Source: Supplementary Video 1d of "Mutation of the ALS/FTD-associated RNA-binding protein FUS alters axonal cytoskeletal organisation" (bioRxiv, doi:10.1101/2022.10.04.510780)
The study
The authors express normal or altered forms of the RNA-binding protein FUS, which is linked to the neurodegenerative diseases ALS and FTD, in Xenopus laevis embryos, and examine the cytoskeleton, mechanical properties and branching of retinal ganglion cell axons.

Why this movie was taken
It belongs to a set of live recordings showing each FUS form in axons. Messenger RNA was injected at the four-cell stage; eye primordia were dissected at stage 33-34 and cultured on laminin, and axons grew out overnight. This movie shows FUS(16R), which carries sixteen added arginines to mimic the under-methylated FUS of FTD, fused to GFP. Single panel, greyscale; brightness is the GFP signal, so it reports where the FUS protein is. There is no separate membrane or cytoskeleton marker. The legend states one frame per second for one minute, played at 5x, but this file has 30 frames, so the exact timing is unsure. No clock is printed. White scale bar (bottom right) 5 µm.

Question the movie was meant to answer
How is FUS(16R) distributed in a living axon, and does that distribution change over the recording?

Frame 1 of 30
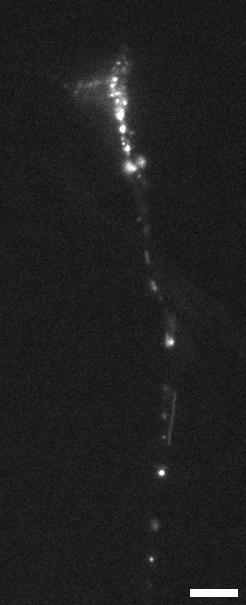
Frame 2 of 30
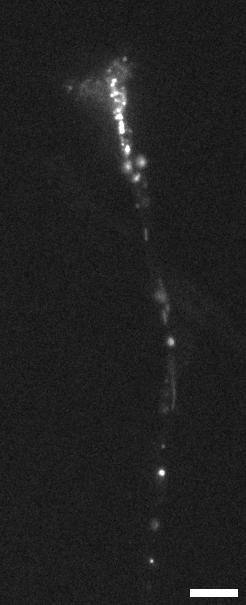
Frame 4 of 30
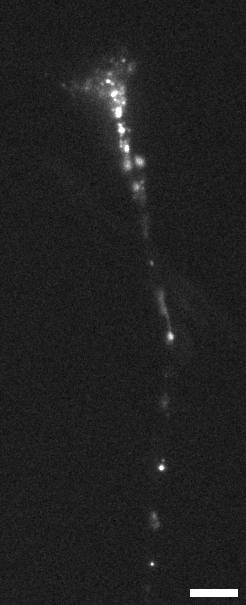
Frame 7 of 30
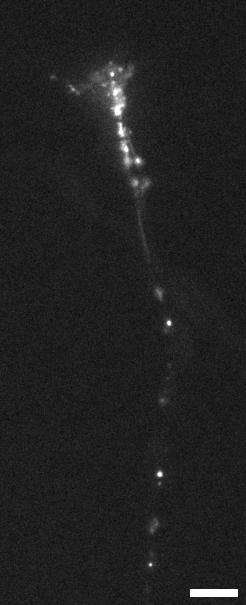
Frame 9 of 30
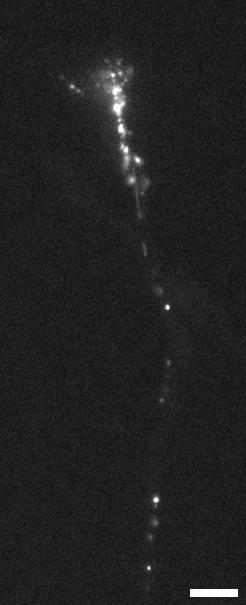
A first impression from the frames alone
Cargoes repeatedly stop at one shaft site that may be a contact or nascent branch point. Seen: a fuzzy FUS(16R) body sits near this spot from the first frames. The bright mid-shaft granule travels about 6 µm to reach it, stops there by frame 13 and stays to the end. The fuzzy body leaves around frames 14-15, and from about frame 25 the rearward round body halts within roughly 2 µm. Very faint haze fans away from the shaft here in many frames, and a faint line sometimes appears on the opposite side, as if a dim process crossed or joined the axon. Other cargoes pass freely, so the site is not simply blocked. Established: in Xenopus retinal axons, RNA granules have been reported to dock at sites of branch emergence. Inference: this may be a docking site set by a contact, crossing neurite or early branch, which bears on the study's branching question. The notes treat the stop as an isolated stall and do not mention the faint process.

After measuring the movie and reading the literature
Granule stops beside a faint crossing process
In one axon, a bright FUS(16R) granule stops beside a faint, granule-free process that seems to cross it, but only 1 of 5 long stopping places on that shaft has such a process beside it and granules can pass, so the movie does not show that the process makes cargo stop or that a branch is forming.

The question is whether a faint process makes FUS granules stop, or marks a coming branch. One crossing in one axon cannot answer it: there is no membrane marker, no follow-up, and 0 of 3 other axon movies has a comparable crossing.

What is seen is sound. Averaging reveals a faint static structure: a band from the upper left, a fan to the lower right, and a bulge against the shaft. The two bands are nearly collinear, within 0.3-0.6 µm. Their diffuse signal is similar to that of the shaft between granules, yet no puncta were found in the bands, where 78-140 would be expected at the shaft's lowest rate. So the process is granule-free rather than simply dim. I infer that it is another neurite crossing or touching this one (about 60%). The matching diffuse level leaves a sheet or branch of the same axon possible, and autofluorescence is not excluded.

The bright granule travels 6.3 µm towards the growth cone and rests from about frame 13 to the end, within the haze-flanked stretch but 3.5 µm from the fitted crossing. A fuzzy body was there first. A round body from the other side slows 1.7 µm short of the granule, without fully stopping. Two small cargoes, one each way, appear to pass.

The link to the process is weak. Of five places on the shaft where signal persists at least 10 frames, one lies beside haze; 1.0-1.4 are expected by chance from the 19-28% of shaft that haze flanks. Against my reading, haze and occupancy correlate positively, with p=0.016 including the shaft next to the growth cone and 0.06-0.08 without it. The claimed site also ties for longest at a low threshold and is the longest at the highest. These rest on a handful of objects, so a modest effect of contact remains possible.

The paper uses the movie only to show granular FUS. Its RNA kymograph shows ordinary stationary granules, and its Methods mention choosing non-crossing axons for RNA tracking. The nearest known work, in the same cell type, found 41% of RNA granules stationary in a minute, docking before 84% of protrusions, and only 22% of dockings followed by one. Granule stops are therefore common, and no protrusion is seen to grow here.

I hold an ordinary pause beside a crossing process as most likely (about 65%), with contact-induced docking about 15% and docking at a nascent branch about 10%. What stopped the granule is untested. Imaging many crossings with membrane and mitochondrial labels, scoring dwell at crossing and non-crossing shaft, would settle it.

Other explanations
1. Contact-induced docking, about 15%. For: the stop, the slowing and the weak correlation. Against: 2 cargoes appear to pass; 4 of 5 long-dwell sites have no haze; the stop is 3.5 µm from the fitted crossing.
2. Fan and bulge belong to this axon (membrane sheet or nascent branch), with docking at the base: about 10%. For: they abut the shaft and have a similar diffuse level; a control image in Fig. 1b shows a pale shaft-side lobe; docking before branching is published. Against: collinear band on the far side; no growth in 30 frames; 0 puncta in the bands. Too short to exclude a later branch.
3. Obstruction by bodies already there (fuzzy body, then granule): about 8%. For: the granule stops as it meets the fuzzy body and the round body slows just before the granule. Against: passing cargo.
4. Artefact or debris for the faint band: about 2%; neurite-shaped and reproducible across blocks. Autofluorescence of an unlabelled cell is not excluded.

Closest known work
Nearest, opened at passages: PMC5563073 (Wong 2017). Xenopus retinal axons in vivo; RNA granules dock >10 s before 84% of protrusions against 16% at random sites; 40.8% stationary in 1 min; 22% of dockings precede a protrusion. Same: cell type, granules pausing in the shaft. Differs: RNA label, branches actually form. Left as new: a single FUS(16R) granule stopped beside a pre-existing faint process, cause untested.
PMC6333918 (opened at passages): retinal axons; Rab7a endosomes pause at mitochondria; no crossing neurite.
PMC7873188 (opened at passages): vesicle pauses at microtubule ends in worm axons.
PMC5927716 (opened at passages): FUS(16R) granules in Xenopus axon terminals; dwell sites not in the passages read.
PMC6134038 (abstract only): RNAi machinery at axon branch points.
PMC3103415 (abstract only): presynaptic packets recruited to axo-dendritic contacts.
Searches on crossings showed no direct report; titles and abstracts only.

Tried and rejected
Faint band as noise or debris: unlikely. Site blocked to traffic: unlikely, 2 passing events by eye. Unique dwell site: rejected, 4 other sites; but it is the longest at the highest brightness threshold. Haze-dwell link: not rejected; positive, p 0.016 to 0.08 by range and threshold, exploratory, few objects. Weakly labelled process: my first description, withdrawn, since its diffuse signal matches the axon's. Cargo entering the bands: 0 puncta against 78-140 expected; dim puncta could be missed and the bulge had 2 weak hits. Granule halo as flank haze: unlikely, only the right flank is raised at S=200. Unresolved: frame interval, granule identity, ownership of the process.

